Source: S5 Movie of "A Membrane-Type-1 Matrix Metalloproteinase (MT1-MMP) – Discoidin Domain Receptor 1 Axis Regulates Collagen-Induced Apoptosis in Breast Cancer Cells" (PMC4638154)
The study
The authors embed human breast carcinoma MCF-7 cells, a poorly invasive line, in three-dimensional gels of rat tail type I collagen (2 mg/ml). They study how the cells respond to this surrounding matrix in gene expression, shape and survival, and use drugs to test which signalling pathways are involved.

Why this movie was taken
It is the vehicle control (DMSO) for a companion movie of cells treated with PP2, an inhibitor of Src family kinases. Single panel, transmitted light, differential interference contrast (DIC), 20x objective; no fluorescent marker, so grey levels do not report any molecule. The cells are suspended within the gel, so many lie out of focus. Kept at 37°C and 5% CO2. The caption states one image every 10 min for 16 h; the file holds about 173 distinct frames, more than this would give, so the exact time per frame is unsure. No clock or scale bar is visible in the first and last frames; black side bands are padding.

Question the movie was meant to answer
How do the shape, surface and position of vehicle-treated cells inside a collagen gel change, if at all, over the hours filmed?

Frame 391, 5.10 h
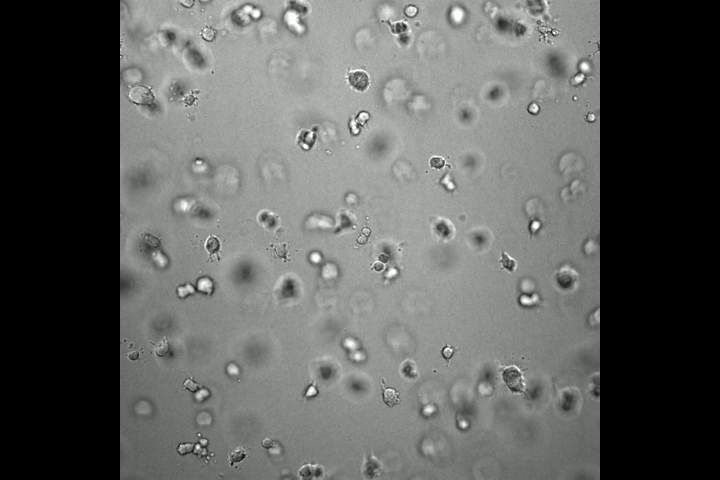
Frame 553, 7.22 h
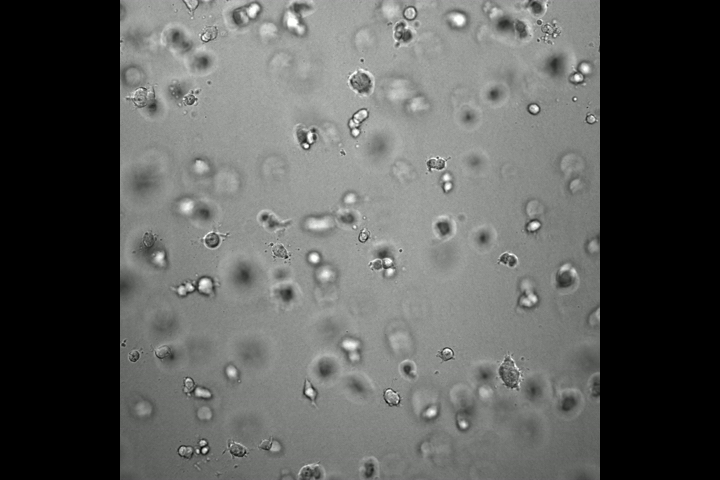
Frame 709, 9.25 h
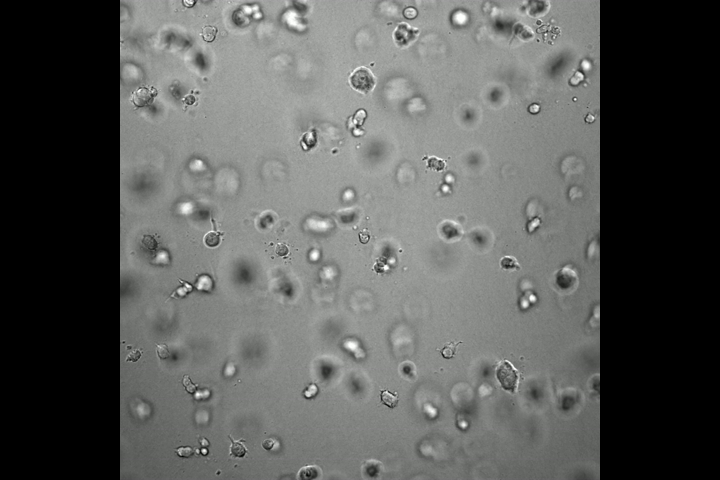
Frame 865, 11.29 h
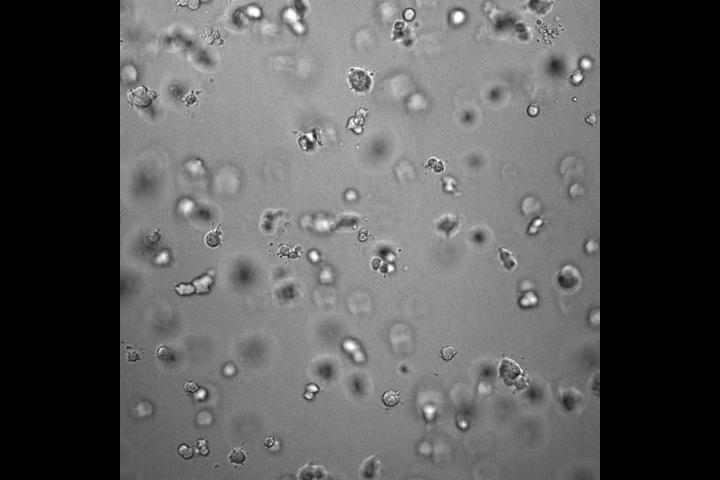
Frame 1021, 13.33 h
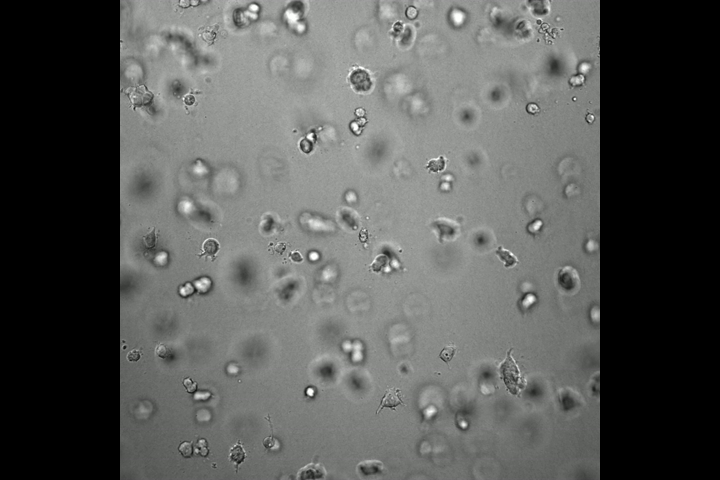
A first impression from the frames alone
A single protrusive zone travels around an otherwise smooth cell, then swings back. Frames: after a nearly smooth phase at 4.1-4.6 h, processes appear on the lower side at 5.0-5.5 h, on the right or upper right at 6.4-8.2 h and at the top at 8.7-9.6 h. They then move back through the upper right (10-11 h) and right (11.9 h). After a smooth pause at 12.3 h they are on the lower side at 12.8-13.7 h. The rest of the outline stays mostly smooth, and the body moves by no more than about half its diameter. The notes record each change, but not that together they form an ordered sweep and return with usually one active zone. Inference: a single self-reinforcing polarity site (Rac/Cdc42-like competition) may drift around the cortex because no collagen contact stabilizes it. Alternatively, the whole round body with its process may be rolling in its cavity. One cell cannot exclude chance.

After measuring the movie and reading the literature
One trapped cell's feelers dwell, then switch sides
One round breast cancer cell held in a collagen gel put out its thin processes mostly from one side at a time, kept to one side for about five hours, and then started again elsewhere, instead of sweeping smoothly around.

The claim that a protrusive zone travels in order around the cell does not stand, and what remains is counted in one cell. The tests for a cause (collagen attachment, Rac/Cdc42) and for depth cannot be run on single-plane, unlabelled DIC images.

Control MCF-7 cells in collagen stay nearly round and put out thin processes. I viewed 98 distinct images of the chosen cell, about 10 min apart, and mapped process signal by angle and time. From 4 h on, 56 of 58 active frames have a single sector; with a more sensitive threshold it is 58 of 69. So the reader was right that one zone is usually active and that the body hardly moves.

The order is different. A lower-left process lasts to about 6.1 h; within 20 min the leading angle changes from 240 to 35 degrees, with brief overlap. The upper-right cluster then stays until 11.4 h. What looked like travel to the top and back is turnover among its branches. From 11.5 to 12.4 h new processes appear at the right, bottom and lower left while upper-right residue remains; this is the only stretch that resembles a sweep. The lower side is active to the end.

Successive direction changes are uncorrelated (-0.03), whereas imposed sweeps give 0.48-0.85. Interior texture shows no net turn from t69 to t74 or t34 to t39, so in-plane rolling does not drive the switches. Turns of 25-35 degrees at t70-76, and 35 degrees over two hours with the zone in place, go the other way, and some turning may contribute.

In this cell, 0.79 of new growth falls within 90 degrees of the present zone, against 0.37 expected, and memory of position fades in 2-4 h. Local renewal followed by re-siting is the simplest account. None of 11 other cells, five control and six PP2-treated, passes that growth test, although tracking was poor in several. I therefore claim nothing for control cells as a group.

The paper describes continuous extension and retraction; S14 Fig shows the active side of a round control cell changing within an hour, and S15 Fig one dominant paxillin-positive cluster. Fig 8 and Fig 9 are fixed cells. The nearest outside result opened is Dictyostelium pseudopod splitting with de novo re-siting; relocating yeast polarity sites are also known. What is left is one cell's five-hour dwell and timed switch, which is of low interest.

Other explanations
1. Drifting Rac/Cdc42 site (about 10%). For: mostly one sector, growth near the present zone, the 11.5-12.4 h sequence. Against: five-hour stationary dwell, near-opposite switch, no step persistence. No reporter; the molecule is untestable here.

2. In-plane rolling as driver (about 5%). Against: t69 to t74, interior rotation 0 deg (correlation 0.78) while new processes appear right and then below; t34 to t39, +5 deg (0.52) while the zone changes sides. Imposed rotations of 10-60 deg are recovered. Measurements that go the other way: -35 deg (0.65) for t70-75 and -25 (0.58) for t71-76, the same sense as the 11.5-12.4 h move; +35 deg (0.66) for t40-52 with the zone in place; +70 (0.63) for t34-37 in an elongated body; 95 deg (0.45) for t69-78, unreliable. In the stationary window the 90th percentile is 18.5 deg at 5 frames, maximum 35. So some turning by the body, or reshaping, may contribute around 11.5-12.5 h.

3. Processes entering or leaving the focal plane, or out-of-plane tilt (about 15%). For: body contrast changes at 3-4 h. Against: extension, branching and residue are seen in plane. Not excluded.

4. Random versus bipolar re-siting: about three or four switches in one cell cannot separate them.

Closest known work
Nearest: the source, PMC4638154 (passages and figures opened). Same cells and gel, repeated extension and retraction, active side changing in S14. Left as new: only the roughly 5 h dwell and a timed side switch in one cell.

PMC2920832 (opened): Dictyostelium pseudopods split near the current one (about 55 deg) or arise de novo at nearly uniform angles. Same logic of local renewal plus re-siting; differs in organism, migration and absence of collagen.

PMC3305346 (opened): travelling curvature waves, non-adherent Dictyostelium, about 35 um/min; far faster, front to back.

PMC3914813 (opened): transient lamellipodia; cites lateral waves around spreading cells.

PMC10569529 (opened): yeast Cdc42 sites appear, disappear and relocate erratically before stabilizing; mating yeast and simulation.

PMC7929972 (opened): GTPase pattern models. PMC6158345 (opened): 3D protrusion review; this ordering not in the passages read.

PMC6070293, PMC4728132 (openings only): exploratory or competing Cdc42 sites in yeast.

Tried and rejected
A centroid tracker was pulled toward processes and was replaced by a circle fit. A step correlation of 0.44 in the focal cell fell to -0.03 once weak, undirected frames were removed. Adjacent-gain p values near 0.00-0.01 in m3, m4 and p5 (45-90 deg bin only) did not hold for gain within 90 deg (p = 0.27, 0.45, 0.59). My earlier statement that several zones commonly coexist was too strong: 2 to 11 frames, by threshold. My earlier statement that large interior rotations occur only at low correlation was wrong; values are now listed under rivals. Earlier autocorrelation included debris and was recomputed after 4 h. Literature searches on circling protrusions gave mostly unrelated papers. A check used a wrong paper id.

